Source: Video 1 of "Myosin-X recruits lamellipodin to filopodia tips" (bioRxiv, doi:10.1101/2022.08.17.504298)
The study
The authors look for proteins that bind or are carried by the molecular motor myosin-X (MYO10) in filopodia, the thin actin-rich protrusions of cells. One candidate is lamellipodin (RAPH1). They ask where it localizes, how it relates to MYO10 and what it does in filopodia.

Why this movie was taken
It is part of the basic description of the two proteins in living cells, with no knockdown or mutant. U2-OS human osteosarcoma cells express RAPH1-GFP and MYO10-RFP (mScarlet-tagged) and are filmed live on an Airyscan confocal microscope. Three panels show the same field: left, RAPH1 (grey); middle, MYO10 (grey); right, merge, with RAPH1 green and MYO10 magenta, so overlap looks white. Scale bar 1 µm. The printed clock runs from 00:00 to 01:18 over 100 frames; its units are not given but are most likely min:s, about 0.8 s per frame.

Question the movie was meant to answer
Where are RAPH1 and MYO10 in filopodia, and how do the two signals relate to each other over time?

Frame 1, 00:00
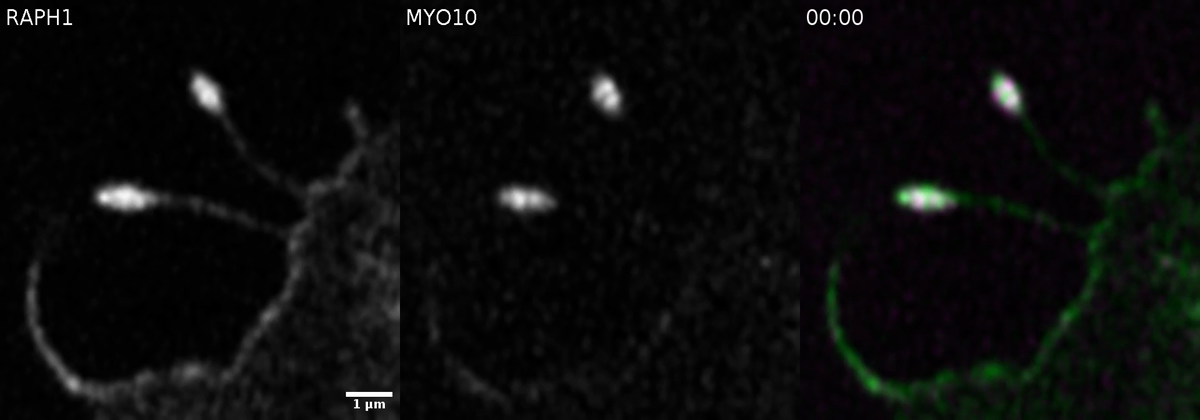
Two filopodia extend from the edge of this U2-OS cell, and each holds RAPH1 and MYO10 together at its tip. A filopodium is a bundle of parallel actin filaments with their growing barbed ends pointing outward. MYO10 is known to walk toward barbed ends, so it collects at the tip and can carry or anchor partners there. Lamellipodin (RAPH1) binds membrane phosphoinositides, actin and Ena/VASP proteins, which favour filament elongation, so it is a plausible part of the tip machinery.

Both filopodia, roughly 3–4 µm long, are already built, and their tip complexes are enriched over about a micrometre rather than confined to a single point. MYO10 is nearly restricted to these tips, whereas RAPH1 also lines the shafts weakly and continues along the cell edge, probably through its membrane or actin binding. A curved process below carries RAPH1 but only a trace of MYO10 and no bright tip in view, so RAPH1 at the membrane does not seem to require concentrated MYO10.

Sharing a tip does not show that MYO10 transports RAPH1; each could be recruited there separately. The movie will test whether the two signals stay together as the filopodia move, lengthen or shorten. Both proteins are tagged and expressed from introduced constructs, which may enlarge the tip pools.

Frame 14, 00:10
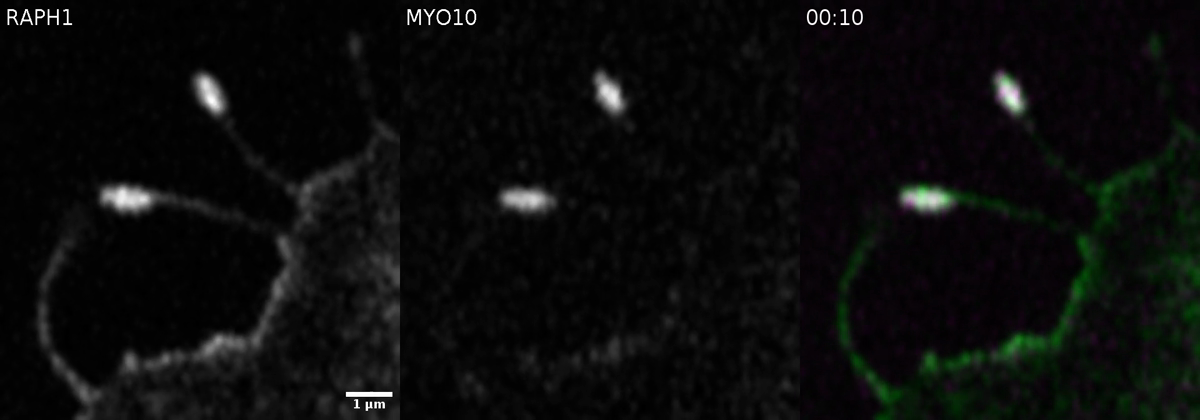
The two built filopodia hold their position while the cell edge around them remodels and starts a new protrusion. Their tips barely move over about 10 s, and RAPH1 and MYO10 stay together there; RAPH1 dims and recovers in both tips at once, which fits a small focus change. A stable tip pool fits continued anchoring or balanced exchange, but with so little movement it cannot test co-transport.

The edge below them advances roughly half a micrometre into the gap, and RAPH1 lines its ruffled front. This probably reflects actin polymerisation pushing the membrane, where lamellipodin is known to support Ena/VASP and Scar/WAVE activity (PMC5511208). MYO10 gathers along the same thickened stretch as a faint line, about twice the brightness of spots over the cell body. Toward the base of the curved process, a RAPH1 spot rises from the edge by about 00:09 as a first bud, and weak MYO10 sits with it.

On the upper edge, a short filopodium lengthens: its tip moves out about 1.4 µm, near 0.14 µm/s, with a small RAPH1 knob and at most a trace of MYO10. It may grow without a large tip pool, although tilting into focus could contribute. The curved process bends slightly inward.

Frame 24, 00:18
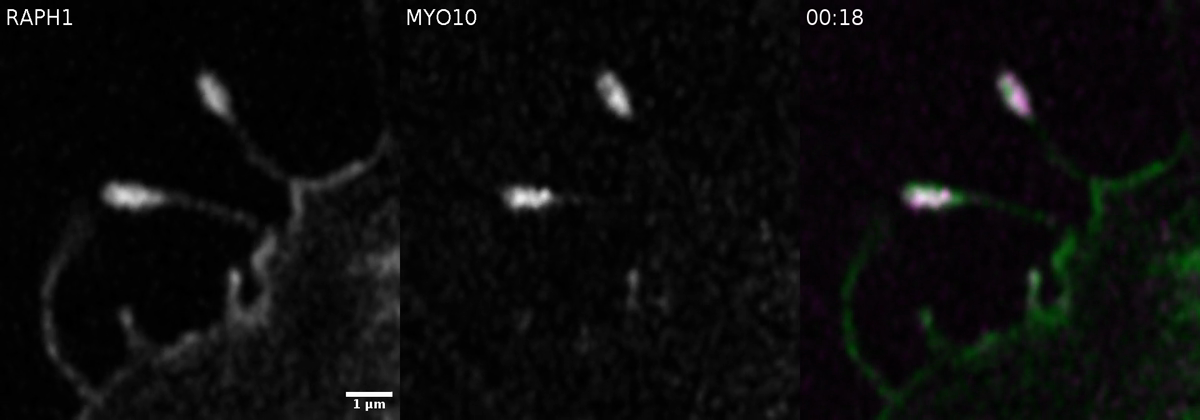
The cell is building new filopodia from the RAPH1-lined edge that had just advanced. Near the middle of that edge, a RAPH1 thickening becomes a bud at about 00:14, and its tip pushes out roughly 1 µm by 00:18. At this speed, rapid actin elongation is the likely driver. RAPH1 is enriched at the tip from the start, and MYO10, already gathered faintly over the thickening, sharpens into a spot that peaks near 00:15, then flickers and stretches into a short streak.

The diffuse MYO10 line along the edge fades as this spot appears, so edge MYO10 may be gathering into the nascent bundle; elsewhere MYO10 has been seen moving sideways along the edge into clusters that then start filopodia (PMC5651867). Both proteins were at the site before outgrowth, so the movie does not show which came first.

The bud to the left grows about 0.9 µm with a RAPH1-rich tip. Weak MYO10 stays with it until about 00:16, then flickers close to background, so early growth does not seem to need a large MYO10 pool. To the right, a RAPH1 knot on the edge also gains a brief MYO10 spot at 00:16–00:17. The two mature tips stay in place and keep both proteins, while the upper-edge filopodium keeps growing until its tip leaves the field.

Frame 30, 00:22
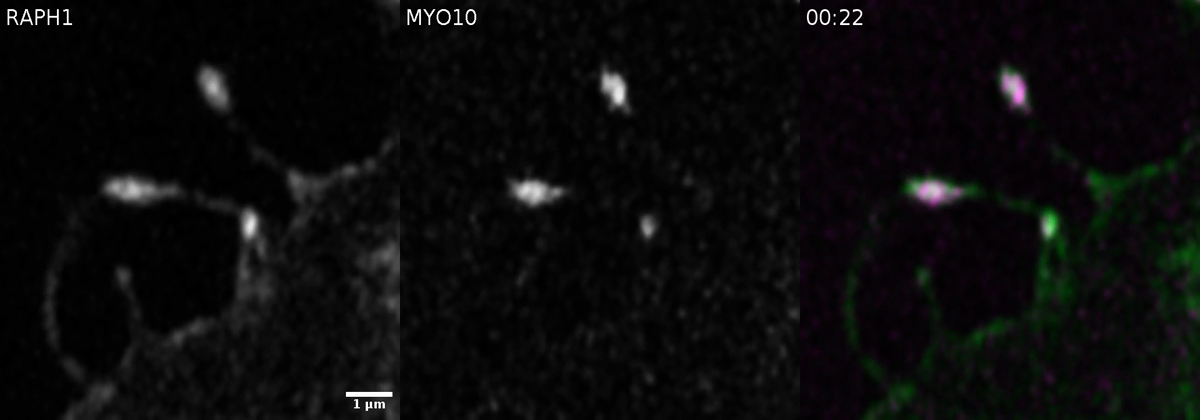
Two neighbouring young protrusions converge, and their RAPH1-rich tips become one compact spot that also holds MYO10. The filopodium that budded earlier advances about 1.2 µm in under 5 s, while the RAPH1 knot on the edge beside it sharpens into a second tip by about 00:18. The tips lean together, touch near 00:21 and are no longer separable by 00:22, with the gap between their shafts narrowing. Probably their actin bundles are zippering together, as crosslinkers and two-headed MYO10 are thought to allow (PMC5651867), but crossing or overlap in depth is possible.

Most MYO10 stays with the earlier tip as it moves, with only a faint signal on the second; it flickers across the pair at contact, then condenses with RAPH1. The two signals thus move jointly, although both could simply be anchored to the same advancing tip. Pooling would explain the brighter RAPH1 spot without new recruitment. It now lies against the base of the lower mature filopodium, perhaps touching it.

The left filopodium lengthens nearly 1 µm with RAPH1 at its tip. MYO10 there is faint but usually above background, so its early growth proceeds with little of the motor. The mature tips keep both proteins.

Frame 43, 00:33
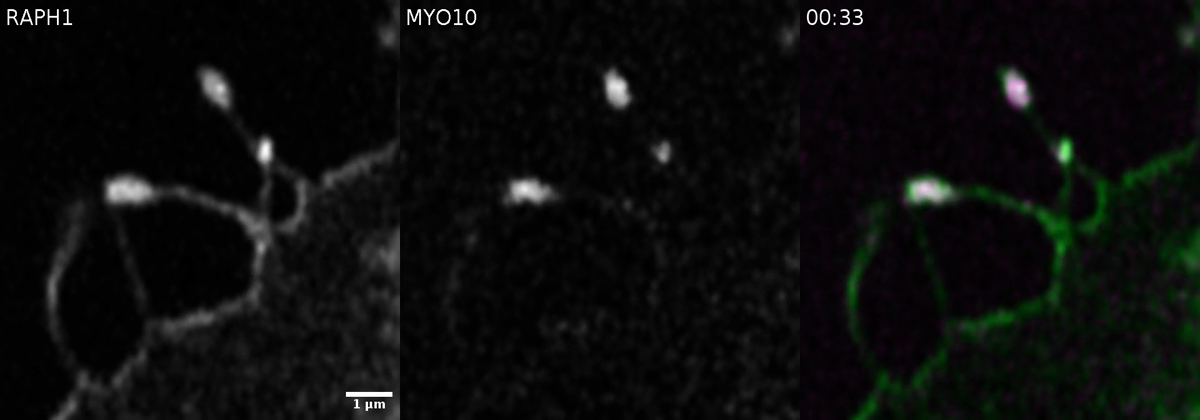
The two young filopodia keep elongating, and RAPH1 and MYO10 ride together at both advancing tips. The tip formed by convergence pushes steadily past the base of the lower mature filopodium between 00:24 and 00:28 without stopping, and reaches the upper filopodium's shaft by about 00:30, advancing roughly 1.7 µm in all. Its signals stretch during the crossing, and some RAPH1 with a faint MYO10 trace stays at the junction until about 00:30, perhaps from one of the two converged tips.

The left filopodium grows about 1.7 µm in 9 s, near 0.2 µm/s. MYO10 at its RAPH1-rich tip strengthens from a faint signal to a distinct spot by 00:28, so MYO10 probably accumulates as the bundle lengthens. At about 00:31 this tip meets the lower mature tip, and their pools become inseparable, suggesting adhesion or pooling, though overlap in depth remains possible.

Shared movement supports a common tip complex, but independent anchoring at the growing ends would look the same: in other cells lamellipodin can be held at the edge partly by binding free barbed ends directly (PMC4543927).

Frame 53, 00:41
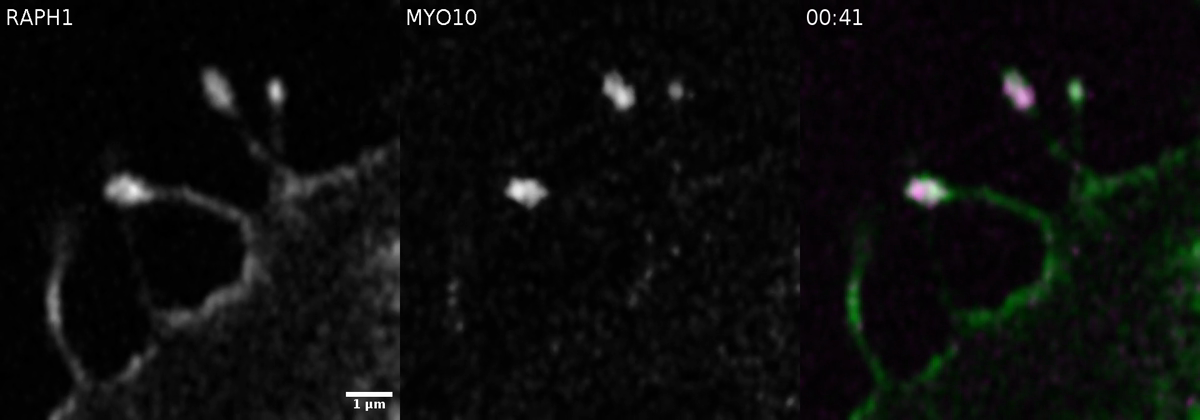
The filopodium formed by convergence keeps growing past the upper filopodium, and its tip carries RAPH1 and MYO10 out together. It clears the crossing by about 00:35 and advances roughly 1.3 µm in 8 s, near 0.16 µm/s, ending beside the upper mature tip without joining it. Contact therefore did not commit these bundles to fusing; they may have passed at different depths. MYO10 flickers strongly at this small tip while RAPH1 stays clearer, but neither is left behind, as expected if both stay bound near the growing barbed ends. Two further tips that swing briefly into the margin of the field also hold both proteins, one of them rich in MYO10.

Around its base, the cell edge fills the small gap between neighbouring shafts and buries their proximal ends. RAPH1 lines this advancing web, where MYO10 is near background, consistent with branched-actin protrusion between bundles.

The left filopodium's tip remains inseparable from the lower mature tip. A short RAPH1 spike without clear MYO10 emerges there at 00:38 and fades by 00:41, perhaps the left tip pushing past or tilting out of focus.

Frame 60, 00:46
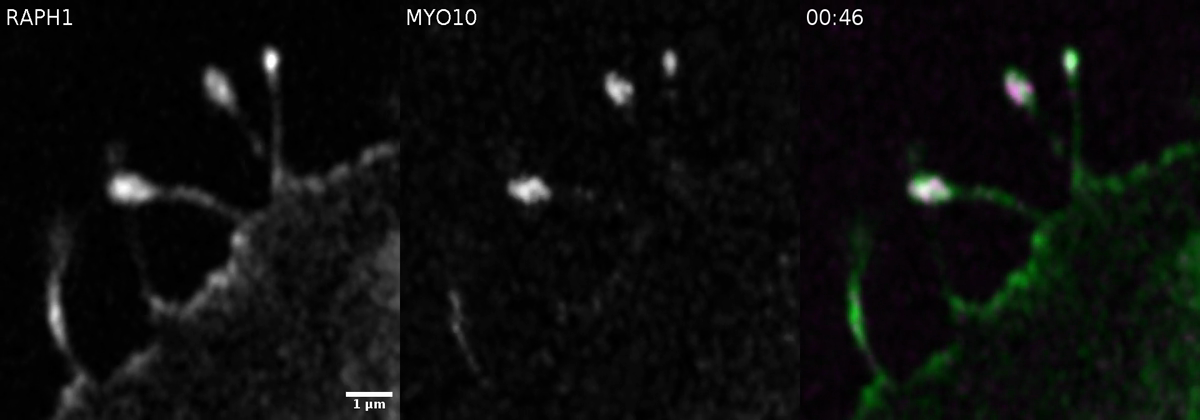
The filopodium formed by convergence is still elongating, and RAPH1 and MYO10 brighten together at its tip. The tip advances about 0.7 µm in 5 s, slightly slower than before, and now extends beyond the upper mature tip. Both signals jump by a similar factor in a single step near 00:41 and the shaft becomes clearer, so the tip probably tilted back into focus rather than recruiting one protein first. Afterwards RAPH1 stays steady, whereas MYO10 flickers between a dot and a short streak with no lasting trend. The two therefore share a destination while the smaller motor pool fluctuates, through exchange or simply because few motors are detected.

The RAPH1-lined edge bulges about 0.3 µm into the gap beside the lower filopodium, shortening its exposed shaft. At that filopodium's tip, the faint RAPH1 spike returns with a brief MYO10 dot at about 00:43, which favours a persistent left filopodium end moving in and out of focus.

MYO10 intermittently traces the curved process as a thin line, probably sparse motors along its actin, still with no tip cluster in view.

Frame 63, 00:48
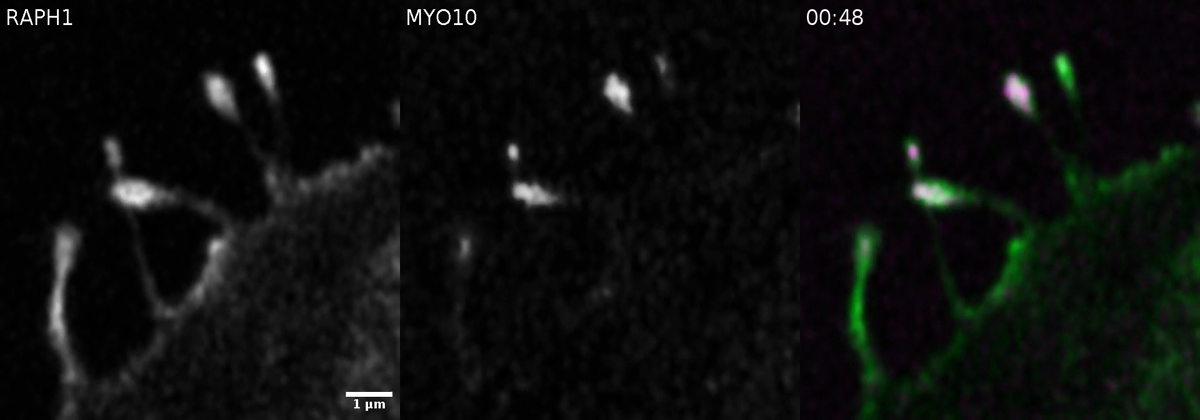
The left filopodium turns out to have a tip complex of its own, holding both RAPH1 and MYO10, about 1 µm beyond the lower mature tip. Its end stays a faint RAPH1 smudge until the last frame, when a sharp RAPH1 tip, a distinct MYO10 spot and a continuous shaft appear together. In the same step the curved process sharpens, while the shaft of the filopodium formed by convergence fades and its MYO10 dims. Such simultaneous changes, with a small jump of the whole field, point to a shift in focal plane rather than sudden recruitment or loss.

The left filopodium therefore probably crossed the mature one and kept its own complex, so the earlier spike with little MYO10 was its end out of focus. The curved process also now shows a RAPH1-rich end with a weak MYO10 spot, so its missing tip cluster no longer supports RAPH1 being independent of concentrated MYO10. Both cases strengthen the pairing of the two proteins at tips, without showing transport.

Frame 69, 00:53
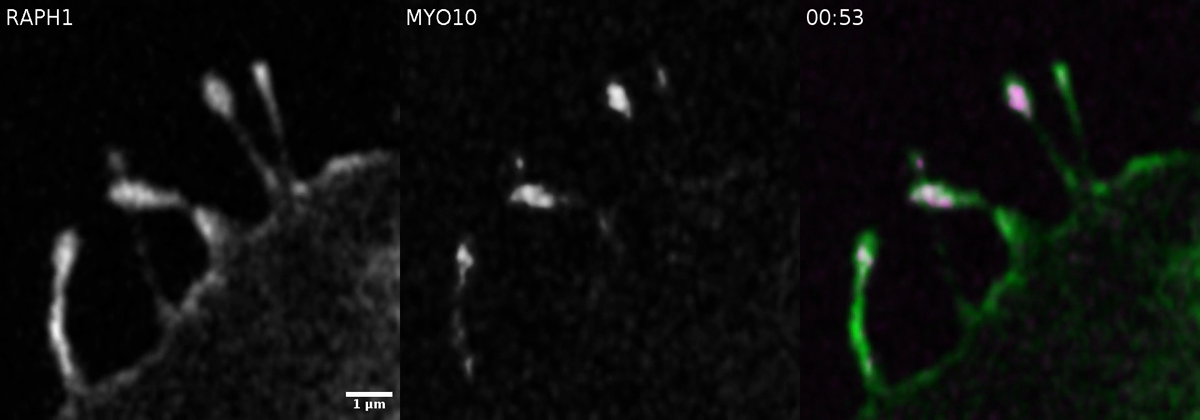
The cell edge beside the lower mature filopodium gathers RAPH1 into a dense patch, which shifts about 0.6 µm along the edge toward that filopodium's base and ends as a wedge against its shaft. Faint MYO10 appears there, flickering between dots and a streak. This may be a new bundle starting to join the shaft, or a small ruffle folding against it; no separate tip has emerged.

The curved process now has a clear tip complex: RAPH1 and MYO10 dim together around 00:49–00:50, then return, and MYO10 becomes a distinct cluster with a few spots along the shaft by 00:53. The joint dip suggests focus, though MYO10's later gain could include arrivals. The shaft spots could be motors in transit, but they cannot be tracked, so direction is unknown.

Elongation has stalled in the filopodium formed by convergence, yet both proteins remain at its tip, so their retention there does not need ongoing growth. The left filopodium's end dims and draws back perhaps 0.3 µm, by retraction or tilt.

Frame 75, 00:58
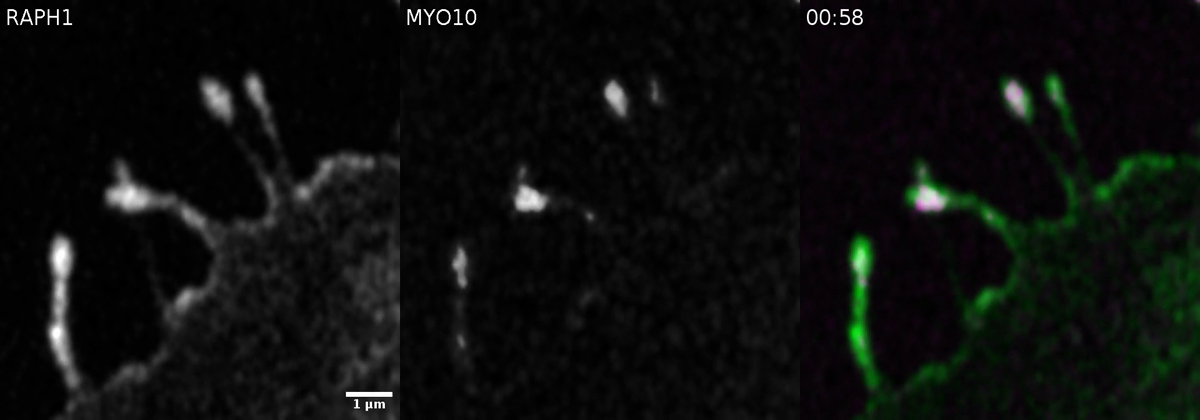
The RAPH1 patch at the base of the lower mature filopodium leaves the cell edge and moves onto the shaft. It shifts outward by roughly 0.3 µm and narrows from a wedge into a streak, while faint MYO10 follows the same path and ends as a small spot within it. This favours a short new bundle zippering onto the shaft over a ruffle; carriage of RAPH1 by MYO10 is possible, but too few motors are resolved to show it. The lower tip pool meanwhile becomes more compact in both proteins, with no visible delivery from the patch.

The filopodium formed by convergence now shortens by about 0.3 µm, and RAPH1 and flickering MYO10 come back with its tip. The pair therefore stays together in retraction too, as expected of a tip-anchored complex.

The edge also draws back around the upper shafts, exposing a common stem. On the upper edge, a MYO10 dot flares at 00:57 within the RAPH1 lining, and a small RAPH1 focus condenses beside it by the next frames, perhaps a new initiation site. RAPH1 also thickens near the left filopodium's base, where MYO10 is barely above background.

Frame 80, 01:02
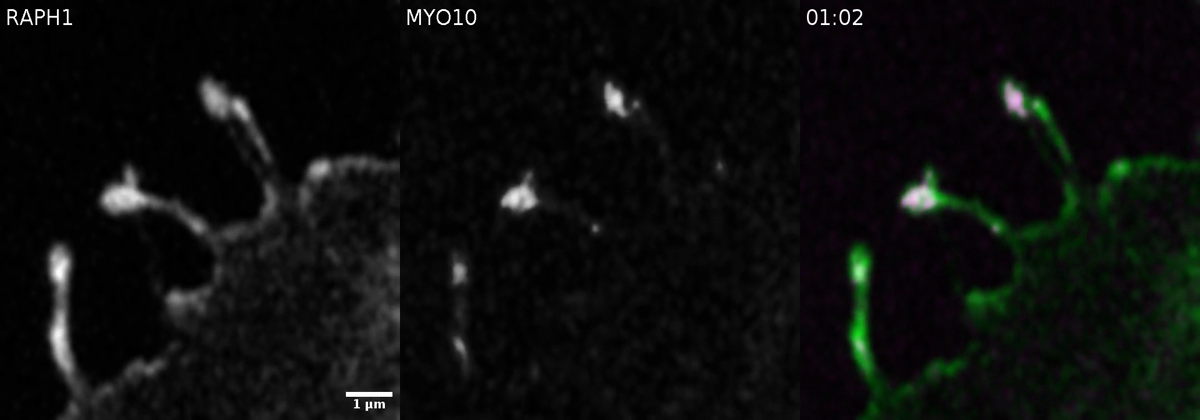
The filopodium formed by convergence keeps retracting and leans into the upper mature filopodium, and its RAPH1 and MYO10 travel together. Its tip moves about 0.5 µm in 4 s, part shortening and part sideways swing, probably because retrograde actin flow now exceeds assembly. Around 01:01 its tip meets the back of the mature tip. RAPH1 stays distinct in each tip, while the retracting tip's MYO10 shrinks to a faint spot against the larger pool. Motors may be leaving or joining that pool, but this spot has always flickered, and the shafts remain separate, so fusion is not shown.

On the lower mature filopodium, the RAPH1 streak stops moving outward. Its intermittent MYO10 spot reappears slightly nearer the cell, which fits rearward flow or a different set of motors better than steady delivery to the tip.

On the upper edge, the RAPH1 focus that appeared at 00:57 drifts slightly along the edge and thickens. MYO10 sits with it faintly through most of the interval, about twice its level elsewhere on that edge, and flares at 01:02, so both proteins mark this candidate initiation site before any bud stands out.

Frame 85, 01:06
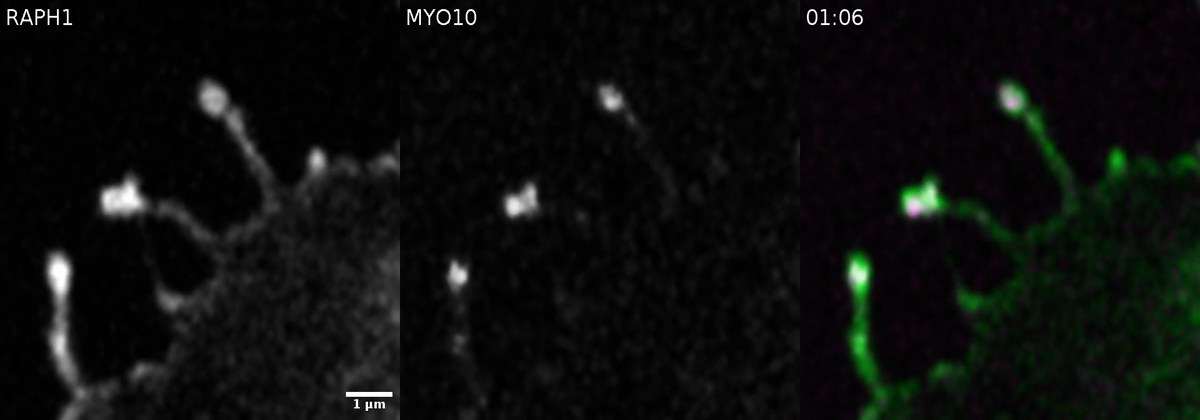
The filopodium formed by convergence now zippers onto the upper mature one as it keeps retracting. The gap between their shafts closes from about 01:03, and its RAPH1 tip slides roughly 0.3 µm back along the neighbour to become a fading shoulder. Its MYO10 spot moves back with it, then thins into a faint streak by 01:06, so this tip complex may be dispersing; overlap in depth could mimic bundling.

The left filopodium's end shortens into the lower mature tip, where RAPH1 and MYO10 form adjoining lobes, so their pools abut without clear mixing.

On the upper edge, the RAPH1 thickening grows into a bud about 0.4 µm tall with RAPH1 at its tip. MYO10 stays with it, weak and varying but above background, strengthening this as an initiation site that holds both proteins before outgrowth, with RAPH1 the easier to see.

In the curved process, both proteins brighten at the tip while MYO10 on the shaft dims. Motor arrival is possible, but no spot can be followed there, and focus could contribute.

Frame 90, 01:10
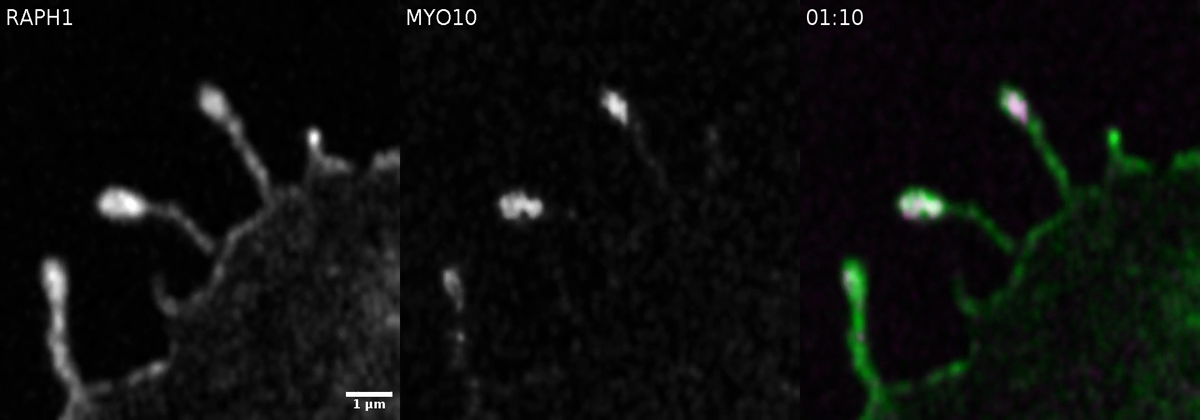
The bud on the upper edge becomes a short filopodium, with RAPH1 and MYO10 together at its growing tip. Its RAPH1 cap rises about 0.5 µm in 4 s, near 0.1 µm/s, over a narrow neck and broad base, as expected when filaments gathered in the edge elongate as a bundle. MYO10 is now a discrete spot on the cap from 01:07 to 01:09, so initiation here does include the motor. It fades to a faint streak by 01:10 while RAPH1 stays bright, suggesting that RAPH1 retention needs little MYO10, or that the few motors are near the detection limit.

At the lower mature tip, the adjoining pools fold into one elongated complex; RAPH1 becomes nearly continuous but MYO10 keeps separate lobes, so contact has not fully mixed them. The left filopodium's thin shaft fades to a hooked stub at the cell edge, by thinning, detachment or leaving focus, so its tip material may be staying behind on its neighbour.

In the curved process, MYO10 dims at the tip more than RAPH1, again without a fixed ratio.

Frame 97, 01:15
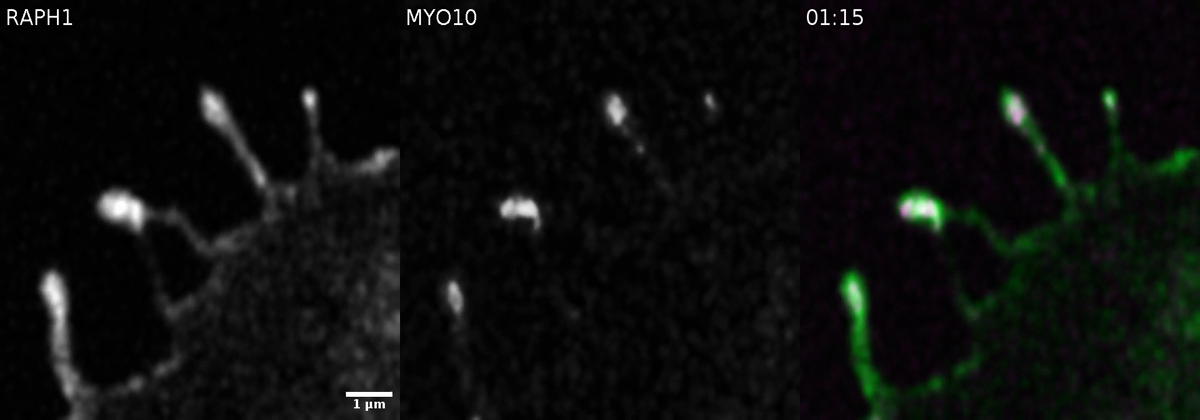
The new filopodium on the upper edge keeps elongating, and RAPH1 and MYO10 travel outward together at its tip. The tip advances about 0.9 µm in 5–6 s, near 0.15 µm/s and faster than before, while its broad base thins into a shaft, consistent with continued assembly of a tight actin bundle. RAPH1 persists at the tip throughout. MYO10 recovers from its dip at once and then varies between a spot and a streak without dropping to background, so that fading was a fluctuation of a small motor pool and not a loss.

The left filopodium's thin shaft reappears, running from the cell edge to the joined tip, so it was probably out of focus rather than detached. RAPH1 and MYO10 in the hind lobe now hook toward that shaft, suggesting this material remains tethered to its own bundle.

MYO10 spots appear along the upper mature shaft, perhaps remnants of the tip complex that zippered there. One seems to slip toward the cell between 01:13 and 01:15, as retrograde flow would carry it, but its identity from frame to frame is uncertain. The curved process shortens by about a quarter of a micrometre, keeping both proteins at its tip.

